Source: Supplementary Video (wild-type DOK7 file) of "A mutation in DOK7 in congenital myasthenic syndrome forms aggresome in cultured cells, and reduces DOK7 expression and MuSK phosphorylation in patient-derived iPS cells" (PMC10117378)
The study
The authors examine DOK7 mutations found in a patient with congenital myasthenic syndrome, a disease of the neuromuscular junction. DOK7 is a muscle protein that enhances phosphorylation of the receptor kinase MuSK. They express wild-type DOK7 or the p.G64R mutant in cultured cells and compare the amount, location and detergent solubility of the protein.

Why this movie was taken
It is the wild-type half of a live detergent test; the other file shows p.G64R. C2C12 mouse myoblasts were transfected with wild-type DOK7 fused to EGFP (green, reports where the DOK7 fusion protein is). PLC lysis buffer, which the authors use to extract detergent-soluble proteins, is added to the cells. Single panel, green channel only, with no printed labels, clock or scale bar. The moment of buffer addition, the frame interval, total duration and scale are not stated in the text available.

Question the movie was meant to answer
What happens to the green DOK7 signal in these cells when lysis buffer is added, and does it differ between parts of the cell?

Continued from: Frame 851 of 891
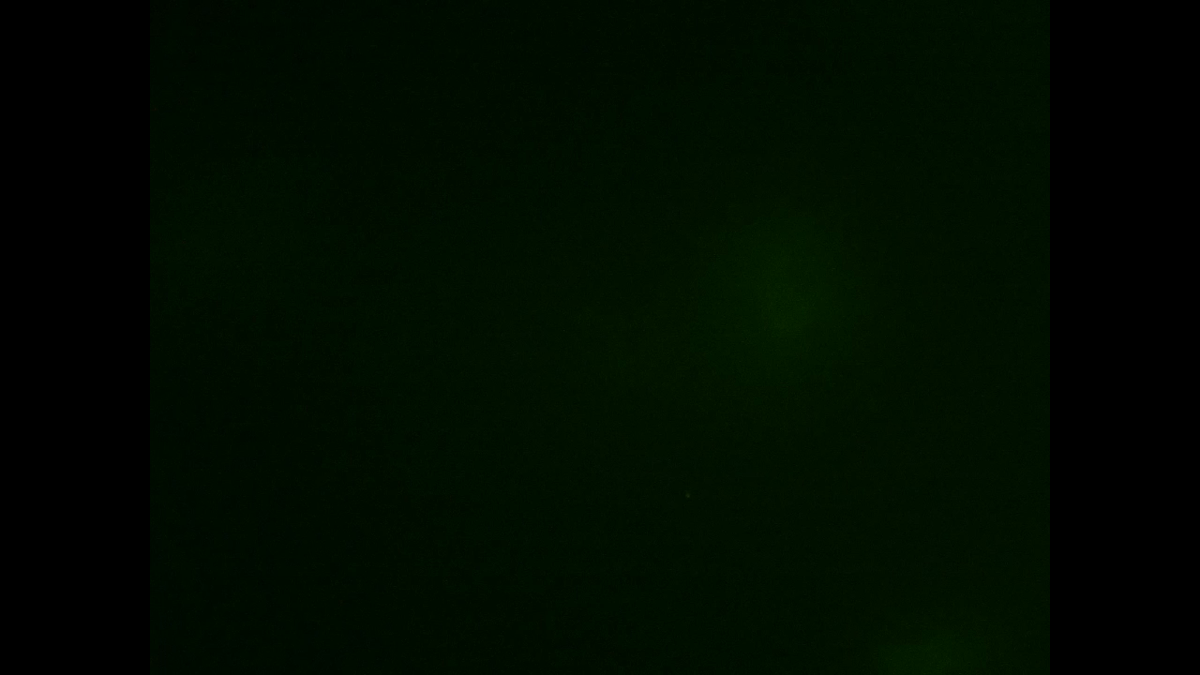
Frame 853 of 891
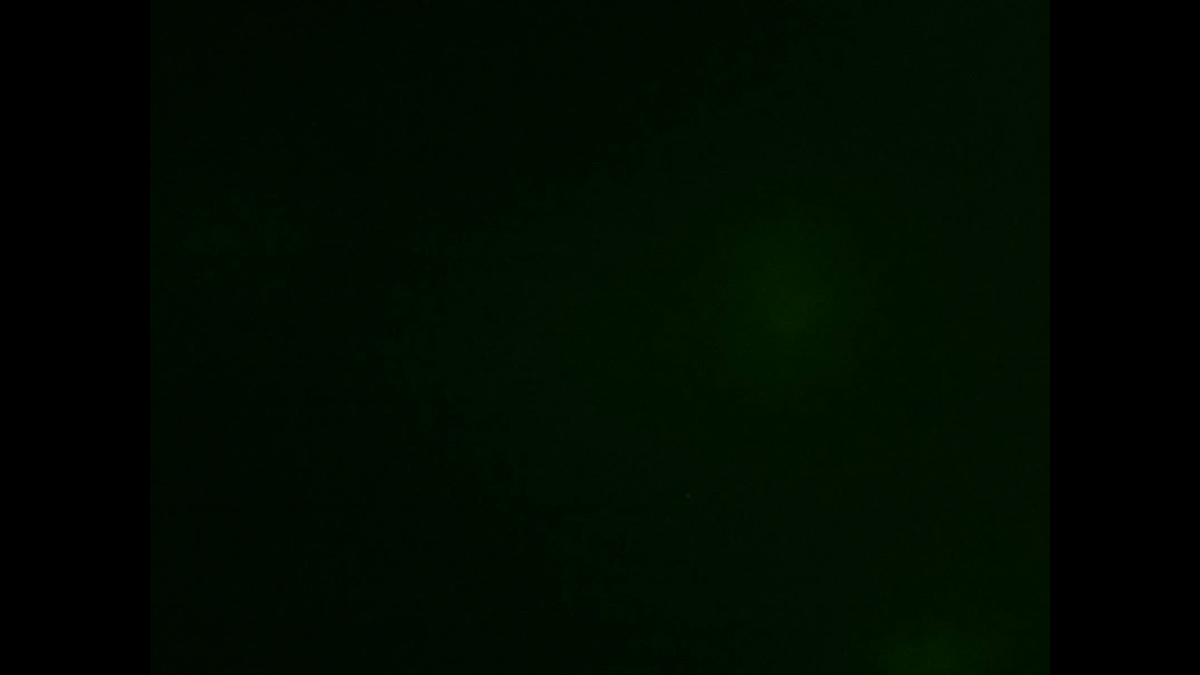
The myoblast remnants show no identifiable release of DOK7 here. The far-side cell's faint haze breaks into a few traces within a single frame, and the pair's haze weakens by roughly a fifth at the same step, as does some of the empty medium. A small change in illumination or encoding near the detection limit explains this better than a last burst of extraction from separate cells at once. After earlier dips the far-side cell's haze returned, so its disappearance would not show that its DOK7 is gone.

The pair keeps its one broad haze, still strongest where the lower cell's nucleus lay, and the cell at the field edge stays detectable. The unchanged position fits a remnant that is still attached, with whatever DOK7 it retains leaving too slowly to register over two frames. Autofluorescence remains an equally open explanation, and the frames still cannot assign the residue to nucleus or cytoplasm.

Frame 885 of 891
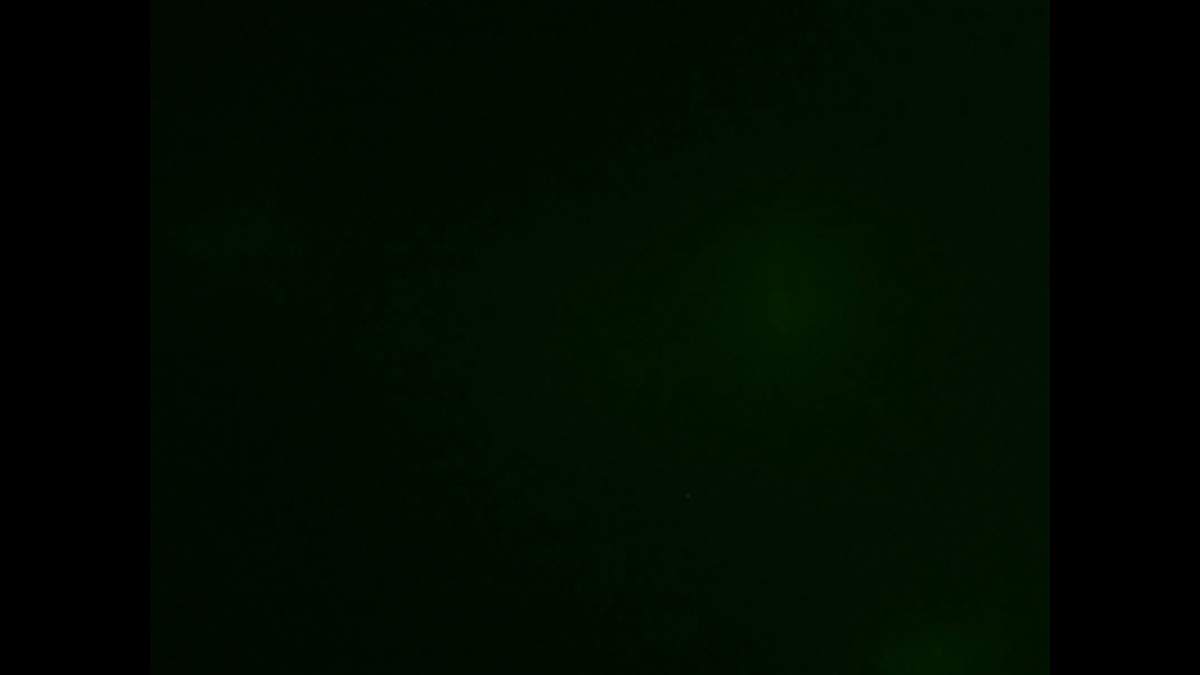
The myoblast remnants show no measurable further release of DOK7, so the system sits at its endpoint, with only faint hazes above background. The pair keeps its single broad haze where the lower cell's nucleus lay, and the cell at the field edge stays detectable. The far-side cell's haze drops out and then returns faintly in its old place, which supports the earlier reading that its break-up was a fluctuation near the detection limit and not a last burst of extraction.

Across the movie, the cells have lost roughly 70–85% of their starting wild-type DOK7 signal, or all that could be seen in the faintest ones, mostly gradually, with the signal around the lower cell's nucleus among the last to fade. That is what a largely detergent-soluble protein with a slower-leaving perinuclear fraction would do, although bleaching, blurring and stray light make the true retained fraction uncertain. The residue could be a small insoluble fraction or autofluorescence. An untreated, equally illuminated control would be needed to separate extraction from bleaching.

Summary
DOK7 is an adaptor that activates MuSK beneath the postsynaptic muscle membrane; its PH domain binds membrane phosphoinositides (PMC4961371). Here lysis buffer tests how firmly myoblasts hold DOK7-EGFP. Freely mobile or lipid-bound protein should wash out, and protein on insoluble structures should stay.

From frame 1 to 115 the cells are intact and their signal is flat, with DOK7 filling the cytoplasm and processes around dimmer nuclei. Loss begins at about frame 117, together in several cells, probably through detergent permeabilisation. The faint cell beside the branched pair is gone by about 203, the short cell is nearly gone by about 327, and the central cell blurs by 339 and loses its last concentrated signal by 515. The pair's cells differ: the upper one has lost about a third by 393, while the lower one keeps most of its perinuclear DOK7 until after 401. At 593 signal remains mainly around the lower nucleus and at the upper cell's process base. By 711 a compact patch at the lower nucleus dominates, and by 833–885 only faint hazes remain. Several brief whole-field changes (for example 219, 395, 595, 677, 697 and 713–721) are illumination, exposure or encoding.

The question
The movie answers this partly. After presumed buffer action, roughly 70–85% of the wild-type DOK7 signal is lost from the cells that remain measurable, gradually and at different times in different cells (frames 115, 215, 339, 593, 885), as expected of a largely detergent-soluble protein. Parts of the cell do differ: the central cell's thin processes empty before its body (215), and in the pair's lower cell the tail tip loses about 70% by 515 while cytoplasm on the tail side of the nucleus loses about a tenth. The nuclei start DOK7-poor and never visibly fill. Thick cytoplasm could explain the perinuclear persistence. The slowest losses match the cell at the field edge, so bleaching may cause much of the late decline; the early uneven loss after a flat baseline is harder to explain that way. A settled grain stays sharp while the cells blur, so the softening is probably in the cells.

In the companion G64R file, the one bright cell loses its cytoplasmic signal between about frames 111 and 195, with a drifting cloud, but a compact body beside its nucleus stays bright to the end. No such body is visible in these wild-type cells. The comparison rests on one much brighter mutant cell whose body is near the display ceiling, so expression level could contribute. Unmarked buffer addition and the absence of an untreated control prevent measuring the soluble fraction.

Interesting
Neighbouring cells lose DOK7 on very different schedules, although loss starts almost together: the short cell is nearly empty by 327, while the pair's lower cell is still bright at 401. This timing is clear; the cause could be buffer exposure, expression level or binding. Test with a membrane-impermeant dye, co-expressed soluble mCherry and controlled perfusion.

The lower cell of the pair keeps DOK7 longest on the tail side of its nucleus; a bright corner on another side fades faster (401–593). This may be a weakly bound pool on cytoskeleton or membranes; confidence is moderate to low, given cell thickness. It does not behave like the persistent juxtanuclear body of the G64R cell, which resembles an aggresome. Another phosphoinositide-binding-domain mutant, Tks4 R43W, forms detergent-insoluble, vimentin-caged aggresomes while its wild type is mostly soluble (PMC4504077). Test with vimentin and centrosome markers in both genotypes at matched expression.

That cell's nucleus stays dimmer than the tail-side cytoplasm until about 607 and matches it by about 671, when both are fading. The envelope may still exclude the fusion, or DOK7 may be tethered outside; blur alone could remove the final contrast. Confidence is good for the pattern, low for the mechanism. Test with free EGFP, a nuclear-envelope marker and photobleaching recovery before and during lysis.

